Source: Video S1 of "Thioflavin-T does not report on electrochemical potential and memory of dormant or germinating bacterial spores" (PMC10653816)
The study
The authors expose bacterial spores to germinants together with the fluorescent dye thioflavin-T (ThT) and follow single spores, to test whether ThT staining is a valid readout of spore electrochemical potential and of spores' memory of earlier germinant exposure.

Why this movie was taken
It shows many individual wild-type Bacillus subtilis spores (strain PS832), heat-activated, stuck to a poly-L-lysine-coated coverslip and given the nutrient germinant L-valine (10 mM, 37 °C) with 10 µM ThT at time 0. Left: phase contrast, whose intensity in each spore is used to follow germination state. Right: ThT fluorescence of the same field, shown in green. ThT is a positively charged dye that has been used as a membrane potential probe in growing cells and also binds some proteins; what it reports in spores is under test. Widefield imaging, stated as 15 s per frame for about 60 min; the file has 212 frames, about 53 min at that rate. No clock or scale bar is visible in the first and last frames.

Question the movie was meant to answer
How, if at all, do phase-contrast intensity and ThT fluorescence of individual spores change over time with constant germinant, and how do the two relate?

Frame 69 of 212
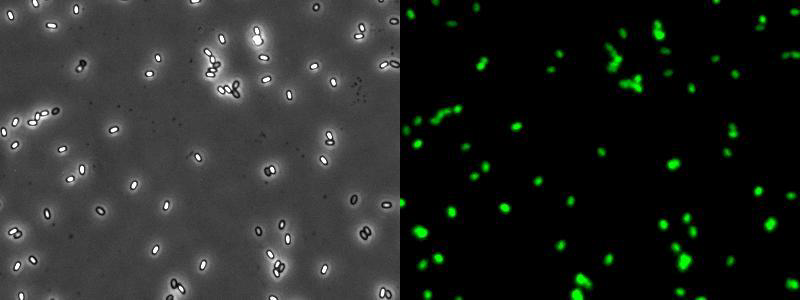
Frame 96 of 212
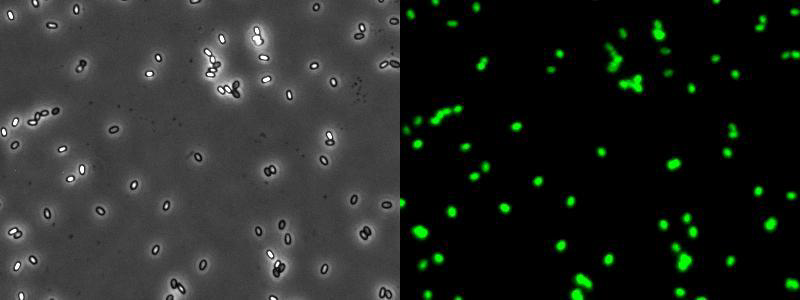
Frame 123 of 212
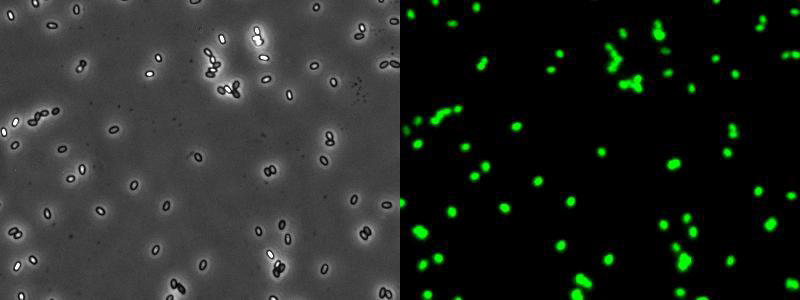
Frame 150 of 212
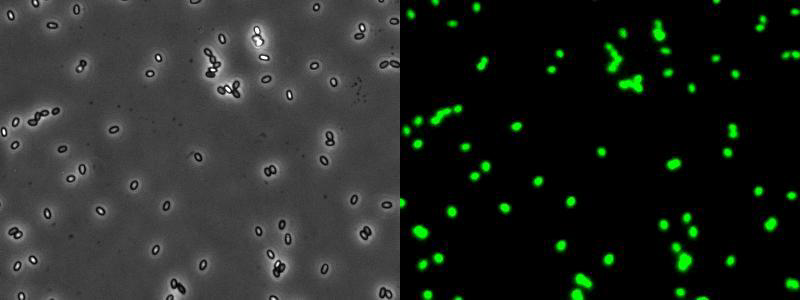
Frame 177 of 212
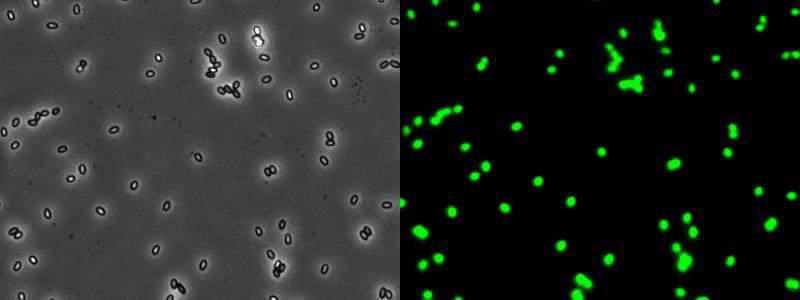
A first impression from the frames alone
ThT dips briefly as refractility falls, then recovers. Seen: after the step, ThT in several spores slips back partly during the phase fall, then levels out or climbs again. The change is therefore up, down, up rather than a single binding step. Inference: the dip could be dye displaced during the CaDPA and cation efflux, a transient depolarisation, or the loss of the refractile core's lensing of fluorescence. Each has a different meaning for whether ThT reports potential.

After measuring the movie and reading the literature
Dye in waking spores rises, dips, then recovers
In about half of the germinating spores measured (24 of 43), the thioflavin-T signal that has just jumped up slips back, by up to about 15%, for a couple of minutes while the spore darkens, then climbs again. The paper's own graphs already show this shape, but its main text does not discuss it and the cause is untested.

The cause of this dip could not be tested here: no fixed fluorophore, added calcium-dipicolinate or independent measure of potential is available. What follows is about its existence and timing in one wild-type movie.

When a spore germinates it releases calcium-dipicolinate, takes up water and turns phase dark. Thioflavin-T (ThT) jumps near the start of this. The first reader saw the jump partly reverse and recover. Measured as total fluorescence in 43 separated spores, 24 slip back by more than their own largest background fluctuation and 19 do not; the median fall is 3.8% against 1.7% for the null. Among spores with little display saturation, 15 of 22 fall by more than 4%. The spores matched to the reader's descriptions fall by about 7-14%. Nothing drifts and the dips are asynchronous. Saturation hides dips, so they may be commoner than counted. In three spores the spot also widens and the fall shrinks in a larger aperture, though 5-14% remains. An unselected average shows only a shelf.

In the 21 clear dips, the fall starts about 75 s after the jump and bottoms about 2 min later, mid-way through the phase decline. The second rise correlates with the end of that decline (rho 0.53, n=27), but not with its start or, significantly, its midpoint. Dips are deeper where darkening is slower. A loss during release, overtaken by a second uptake, fits best. Against a tight link, the steepest ThT fall does not follow the steepest phase fall spore by spore, and ThT is rising at that moment in 11 of 23. Whether dye leaves, dims or is collected less well is untested.

The Coatless movie is no control: its noise matches the effect.

The shape is already in the paper. Fig. 3A shows it by eye in 4 of 7 wild-type spores, and Fig. 2B shows two steps with a pause. The main text describes one increase. The supplement mentions rapid decreases in B. cereus and C. difficile. Fig. S1, plotting this experiment, would not open.

Berberine also enters germinating spores in two phases, and membrane dyes dim during the phase fall while an attached fluorescent protein peaks. What is left as new is a count, a depth and an alignment: a modest caution against reading ThT as a single binding event.

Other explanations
1. Optical: the refractile core's effect on collected light disappears (about 30% for the loss). For: the fall lies inside the phase decline; in three of the deepest or clearest dips the spot widens. Against: no spore-by-spore timing match (rho -0.02, n=23); equal loss in all apertures in other spores. Published probes in the inner membrane move in opposite directions in this interval: SpoVAEa-SGFP2 up, DiIC12 and FM5-95 down (PMC8943000). That argues against one optical factor dominating, but GFP responds to pH and these are not coat probes. Decisive test, a fixed coat fluorophore: not available.
2. Displacement, quenching or altered binding by CaDPA, cations or envelope change (about 55%). For: occurs during release and recovers; spore-surface ThT can be displaced, by dodecylamine (Fig. 5). Decisive test, CaDPA added to stained germinated spores: not available.
3. Transient depolarisation (about 15%). For: ions move in germination. Against: the source paper argues ThT does not report spore potential. No independent potential measurement.
4. Clipping, codec, focus, drift or bleaching as the whole cause (<5%). Against: asynchronous, seen in unsaturated spores and in the authors' plots; autofocus and alternating illumination are described; recovery excludes simple bleaching.
5. Neighbour light: matters for touching spores and may contribute to (333,133), whose pair partner was counted within its spot.

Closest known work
NEAREST: PMC10653816 (the source, opened). Same dye, strain and germinant; Fig. 3A plots the same dip. Left as new: only the count (24/43), depth and alignment to the phase decline.
PMC4670213 (opened): berberine, another cationic dye, B. subtilis with L-valine. Same: uptake from T1 stops before Trelease and resumes at Tlysis. Differs: text reports no dip; its figures were not viewed.
PMC8943000 (opened): DiIC12 and FM5-95 pre-loaded in the inner membrane drop with the phase decline; SpoVAEa-SGFP2 rises to a peak near its midpoint. Same: dye signal falls in that interval. Differs: no dye in the medium; no recovery described in the passages read.
Kikuchi et al. 2022 (Science) was not found in this library and not read.

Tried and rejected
- First phase traces ignored the offset between panels; registered with an affine fit and redone.
- First dip detector missed dips overtaken by a larger second rise; replaced in a check.
- Averages aligned on step, phase onset or midpoint: a shelf, not a dip.
- Slope test, 26/27: search-biased, kept only with that warning.
- Dip timing set by the fastest phase fall: not supported (rho -0.02).
- Second-rise timing against phase onset or midpoint: not significant.
- Coatless movie as control: too noisy and clipped.
- Right-side pair at (360,27)/(362,19): no clear dip in the lower spore; the upper stays phase bright and is contaminated. The description fits (333,133) better.

